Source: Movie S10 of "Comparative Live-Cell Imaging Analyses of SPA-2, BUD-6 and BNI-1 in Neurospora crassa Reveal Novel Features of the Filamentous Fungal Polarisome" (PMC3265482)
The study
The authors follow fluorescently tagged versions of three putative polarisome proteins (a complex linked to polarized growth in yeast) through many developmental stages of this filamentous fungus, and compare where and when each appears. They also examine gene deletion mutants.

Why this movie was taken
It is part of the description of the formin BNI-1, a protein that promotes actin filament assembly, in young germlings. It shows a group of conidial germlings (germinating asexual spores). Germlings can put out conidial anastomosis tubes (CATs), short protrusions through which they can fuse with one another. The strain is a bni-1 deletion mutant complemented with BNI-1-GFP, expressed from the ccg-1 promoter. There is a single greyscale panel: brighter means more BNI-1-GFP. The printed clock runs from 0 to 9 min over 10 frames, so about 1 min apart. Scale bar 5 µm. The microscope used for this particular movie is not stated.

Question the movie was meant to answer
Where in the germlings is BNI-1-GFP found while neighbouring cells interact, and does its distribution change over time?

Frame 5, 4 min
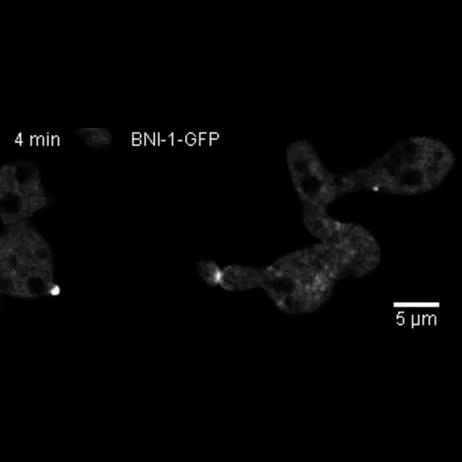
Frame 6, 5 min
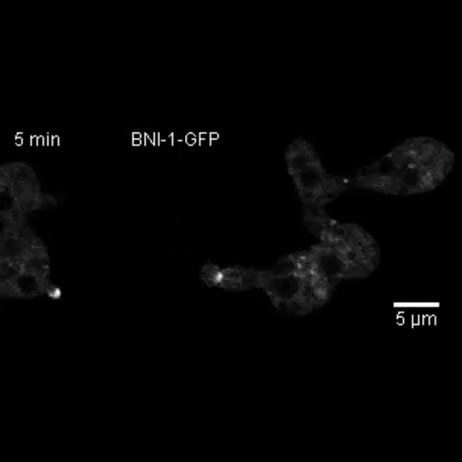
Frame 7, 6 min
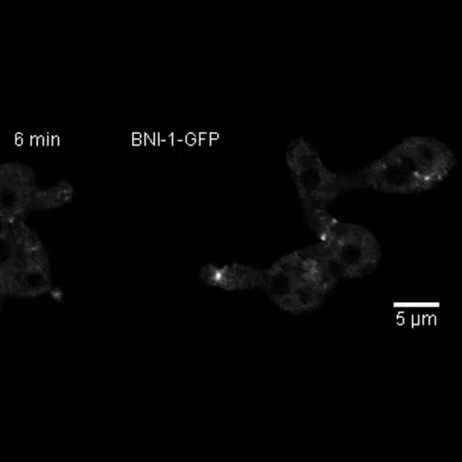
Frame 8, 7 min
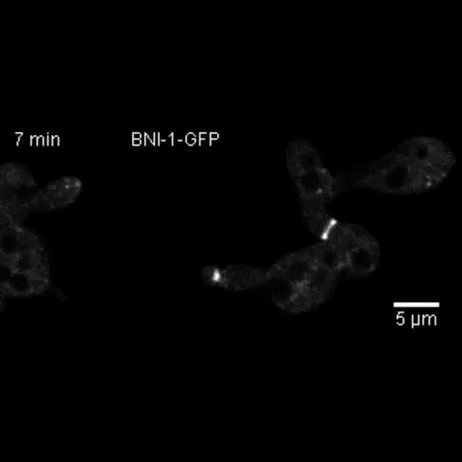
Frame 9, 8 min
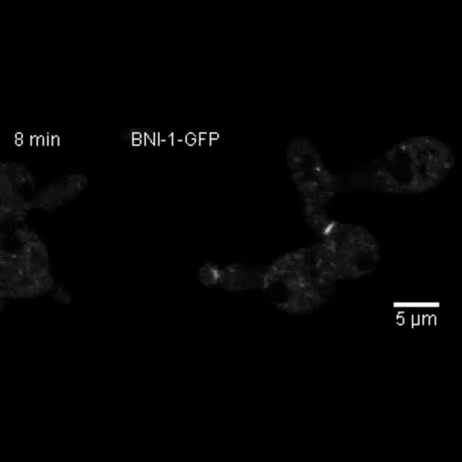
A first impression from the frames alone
Probable BNI-1 septal ring assembles from marginal spots and shortens within minutes, while BNI-1 stays at the CAT contact of the same connected germling. Seen: a marginal spot at 4-5 min, two opposed spots at 6 min, a continuous bright band of about 2.5 µm at 7 min, about 1.4 µm at 8 min and about 1 µm, dimmer, at 9 min. At 7 min it is at least as bright as the CAT focus, which is present at the same time. Known: BNI-1 forms constricting rings at septa in Neurospora hyphae. Inference: a germling engaged in cell contact is also septating, so BNI-1 serves cytokinesis and the contact together, and the new septum could isolate the compartment about to fuse. The background asks only about interacting tips, so this second site is not explained by it.

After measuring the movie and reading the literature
Fungal germling builds a cross-wall ring while fusing
In one fungal germling that is holding a contact with its neighbour, the actin-assembly protein BNI-1 also forms a band at a nearby neck that shortens within about three minutes; the paper already describes this as a cross-wall being made.

A formin is needed both for the actin ring that makes a fungal cross-wall and at the tips through which young cells fuse. The first reader noticed BNI-1-GFP doing both in one connected germling. That is correct, once in one movie, and it is what the authors themselves point out.

Two tests cannot be run here: there is no wall or membrane dye, and no z-stack. A focus check also came out partly against a clean reading. From 6 to 9 min the germling's thresholded area falls 16%, its edges soften, and the neck beside the ring appears to narrow from 2.9 to 2.2 µm. Some of the later shortening and dimming may therefore be optical.

At the neck nothing stands out at 0-3 min. Weak spots at 4 and 5 min (about 3x cytoplasm) are no brighter than other passing spots; only the 5 min one sits where the ring later forms. At 6 min two opposed spots lie 2.15 µm apart. At 7 min there is an edge-bright band of 2.3 µm at 11 times cytoplasm; at 8 min it is 1.2 µm long about the same centre, and at 9 min 0.7 µm at 3.8 times. This 70% shortening is larger than the apparent neck narrowing. The CAT contact focus persists, weaker at 8 min and strong again at 9 min.

The pattern is that of a constricting septal ring. One hyphal BNI-1 septum in single sections goes from paired spots to bar to short remnant (Fig 13B), and one BUD-6 septum does so while FM4-64 shows the cross-wall. Independent work reports that BNI-1 condenses to a ring, follows the ingrowing membrane and disappears. S11 itself mixes depth and time and is not used for the order. A fusion pore would be expected to widen from an existing focus. That a wall was completed is inferred.

A septum serving or isolating the fusing compartment is untested: one event, no solitary germlings scored. Germlings with no CAT contact in view also show BNI-1 or BUD-6 at septa, and germlings both fuse and septate within hours. Coincidence is the simplest reading.

The paper numbers this event '3' in Figure 11A and calls it septum formation; the text says BNI-1 formed a constricting ring in conidial germlings. By eye, the figure's '8 min' panel is the movie's 9 min frame. Real, explained and already reported; low interest.

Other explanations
1. An unchanging ring moving through focus (about 6%, raised after). For: single plane; area, edge sharpness and apparent neck width all fall at 8-9 min. Against: band shortens about 70% while the neck appears to narrow about 25%; absence at 0-3 min, when focus was as good or better, then two spots and a bar.
2. An opening fusion-pore ring between middle tube and right germling (about 2%). For: BNI-1 also marks fusion pores. Against: no prior focus at 0-3 min, and the band shortens rather than widens.
3. Random cortical clusters: can account for the 4 min and possibly 5 min spots (Table 3), not the 6-9 min sequence.
4. Septation tied to CAT contact (about 5%, not exclusive with the main explanation). For: ring follows contact by about 5 min, 1 of 1. Against: no baseline; Fig 11B shows septum-associated BNI-1 in a germling with no CAT contact in view; Fig 1D shows a BUD-6 septum in a germling likewise; the S2 band precedes contact.

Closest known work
PMC3265482 (opened; source paper): same movie, same event, same interpretation. Left over: only the lengths and timing, and the remark that both sites are lit at once.
PMC4011870 (opened in part): BNI-1-GFP in mature hyphae appears 3 min 20 s before membrane ingrowth, condenses to a sharp ring, follows the ingrowing edge and disappears. Same behaviour; differs in cell type, FM4-64 and 20 s sampling.
PMC3653863 (opened at passages on septa and CATs): fusion scored at 3 h and septation at 5 h in germlings in liquid medium; scored separately, without BNI-1.
Justa-Schuch et al. 2010 (cited for BNI-1 at hyphal septa) was not opened.
Two searches returned no title or opening reporting coupling of septation and germling fusion.

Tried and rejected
Lateral drift: excluded. Focus change: not excluded; partly present at 8-9 min, so the earlier statement that it was ruled out by registration is withdrawn. S11 as time evidence for spots-to-bar: withdrawn, because its frames are concatenated z-stacks with repeats; Fig 13B single sections are used instead. A first CAT box cut off the focus and a first scale-bar read hit the text; both redone. The 4 min spot as precursor: rejected. S2 as a repeat of septation: not counted.

